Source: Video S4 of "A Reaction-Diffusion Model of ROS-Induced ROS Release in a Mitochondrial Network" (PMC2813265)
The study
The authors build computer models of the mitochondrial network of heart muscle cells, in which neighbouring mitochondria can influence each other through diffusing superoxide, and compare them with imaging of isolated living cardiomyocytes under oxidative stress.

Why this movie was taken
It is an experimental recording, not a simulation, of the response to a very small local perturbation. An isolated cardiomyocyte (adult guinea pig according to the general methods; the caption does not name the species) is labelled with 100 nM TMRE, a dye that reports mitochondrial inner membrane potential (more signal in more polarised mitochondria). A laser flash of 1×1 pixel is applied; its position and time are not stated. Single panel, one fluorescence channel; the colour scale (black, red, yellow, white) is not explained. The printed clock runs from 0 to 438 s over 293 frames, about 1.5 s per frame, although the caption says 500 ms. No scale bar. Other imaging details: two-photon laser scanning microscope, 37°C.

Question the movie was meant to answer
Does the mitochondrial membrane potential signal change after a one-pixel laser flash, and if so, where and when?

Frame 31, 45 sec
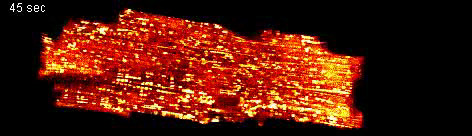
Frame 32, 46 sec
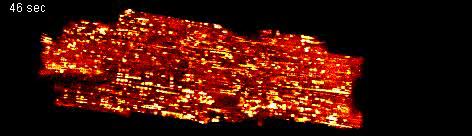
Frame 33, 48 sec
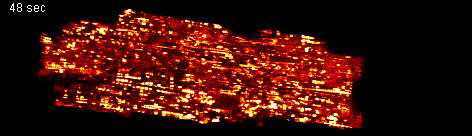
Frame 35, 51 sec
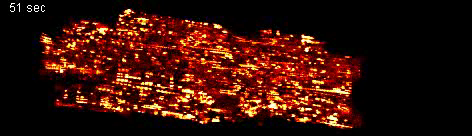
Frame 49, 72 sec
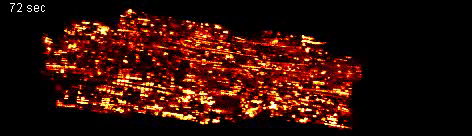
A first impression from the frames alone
A sharp mosaic of polarised holdouts lasts more than six minutes beside failed neighbours. Seen: the same bright mitochondria visible at 45 s persist through the plateau with sharp borders, even where a row continues into failed members. Known: heart mitochondria in a row can be separate or joined by intermitochondrial contacts. Inference: thresholds differ stably among neighbours (scavenging capacity, channel content, respiratory state), or failed members stop making superoxide so the signal dies before recruiting them. The frozen state, neither recovering nor completing, is not what a simple all-or-none lattice would do.

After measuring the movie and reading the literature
Some heart mitochondria stay bright after cell-wide collapse
In one heart cell, after a tiny laser flash, most mitochondria lost their membrane-potential signal, but bright spots covering about a fifth of the imaged area remained, and most of those spots could be followed for more than three minutes.

The decisive tests, a second flash, an uncoupler and a structural marker, cannot be made from these files, so the cause of the survivors is untested. What can be seen is one cell and one collapse.

After the flash, most mitochondria in this heart cell lose their TMRE signal. The mean falls from 415 to 183 in about nine seconds and to 169 by 61 s, and the bright area drops from 0.78 to 0.20 of the cell. The nucleus brightens and then darkens, as expected when dye leaves mitochondria. A speckle of bright mitochondria and short row segments remains.

Most of these are the same spots later. Of 336 peaks, 94-99% are bright through frame 229 in plane-matched frames, and 85% at 231-253. Choosing matched frames favours that answer; unselected frames give 78-95% from frame 86 to 251 at those sampled, against displaced means of about 34-42%. Only 0.1% of dim pixels became bright and 4% of bright ones were lost in the plane-matched average. The end is weaker. The focus moves, the cell shortens at frames 262-263, and direct recovery at frame 293 is 38% against 29% by displacement. The second focal plane still matches after patch registration (0.79), so continuity to 438 s is inferred. Post/pre ratios form a continuum, so "sharp" should be dropped. The bright area also shrinks slowly, so "frozen" is approximate.

Video S3 offers the only partial test of stable identity. In one canine region, four troughs were compared. Neighbouring troughs correlate at 0.77 and 0.83 given a polarised image, but 497/607 s gives 0.61 and 607/697 s gives 0.66, or 0.57 and 0.50 with another baseline. The polarised image alone correlates 0.91 with one trough, signal there declines over time, and no spatial null was run. In S4 too, brighter pre-flash mitochondria more often hold out (AUC 0.69). Lasting threshold differences are my preferred reading, at about even odds; a signal that dies out, and dye-rich spots, remain open. Videos S1 and S2 show no similar mosaic by eye in sampled frames.

Figure 10 of the source plots the mean fall and plateau, and the text says "almost the entire network"; the passages found do not describe survivors. The nearest paper I opened, PMC4151091, says spanning clusters need not include every mitochondrion. Survivors are therefore a known kind. What may be new is their lasting identity, but the two likeliest earlier papers could not be opened, and I hold that case at 0.22.

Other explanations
1. The superoxide signal dies once neighbours fail, so survivors were merely not reached (about 25%). For: almost no recruitment after the first seconds. Against: survivors lie throughout the cell and similar patterns recur in S3, subject to the limits above. It can coexist with threshold differences.
2. Dye aggregates or dye-rich, potential-insensitive spots (about 15%). For: no uncoupler control; brighter pre-flash pixels are more often holdouts; S3 polarised images share the pattern. Against: spots lie in mitochondrial rows, and S3 shows denser rows again between troughs (by eye).
3. Focus and optical section (about 10% as the main cause). Focus clearly changes the pattern later. Against: the mosaic appears during the collapse with an unchanged outline and transient nuclear filling.
4. Display saturation: under 1% of pixels near white; rejected as a cause.
5. Electrical coupling along rows: not tested separately. The holdout pattern loses correlation along the row faster than the pre-flash image (0.50 vs 0.76 at 3 px), so whole rows are mostly not the unit.

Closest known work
Nearest opened: PMC4151091 (Kurz 2014, passages): the spanning cluster "does not necessarily involve all mitochondria" (citing Aon 2004), and some individual mitochondria respond independently of the network (citing Loew 1993, Duchen 1998). Same: non-participants are known. Left as possibly new: the same non-participants over minutes and across some waves.
PMC2813265 (source, opened): same movie, mean only.
PMC7519669 (passages): model with partly depolarised neighbours later recruited; no stable scattered survivors in the passages read.
PMC9146742 (passages): stochastic pore opening; no wave.
PMC384767 (Aon 2004) and PMC2922526 (Kurz 2010) were not in the open collection and could not be read.

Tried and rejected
Wholesale turnover of holdouts: rejected to frame 229; not settled for the last 30 frames. Pre-flash brightness as the full explanation: only moderate (AUC 0.73 same pixel, 0.69 at peaks, 0.55 local mean), so not excluded as a contributor. A rectangle with fewer holdouts: density low at x 80-185, y 55-70 but 0.48 at x 116, y 70-85, so not established. Saturation: under 1%. Two clean states: not found. Not done: percolation cluster statistics, S3 spatial null, per-mitochondrion tracking in S3, measured S1/S2 comparison.

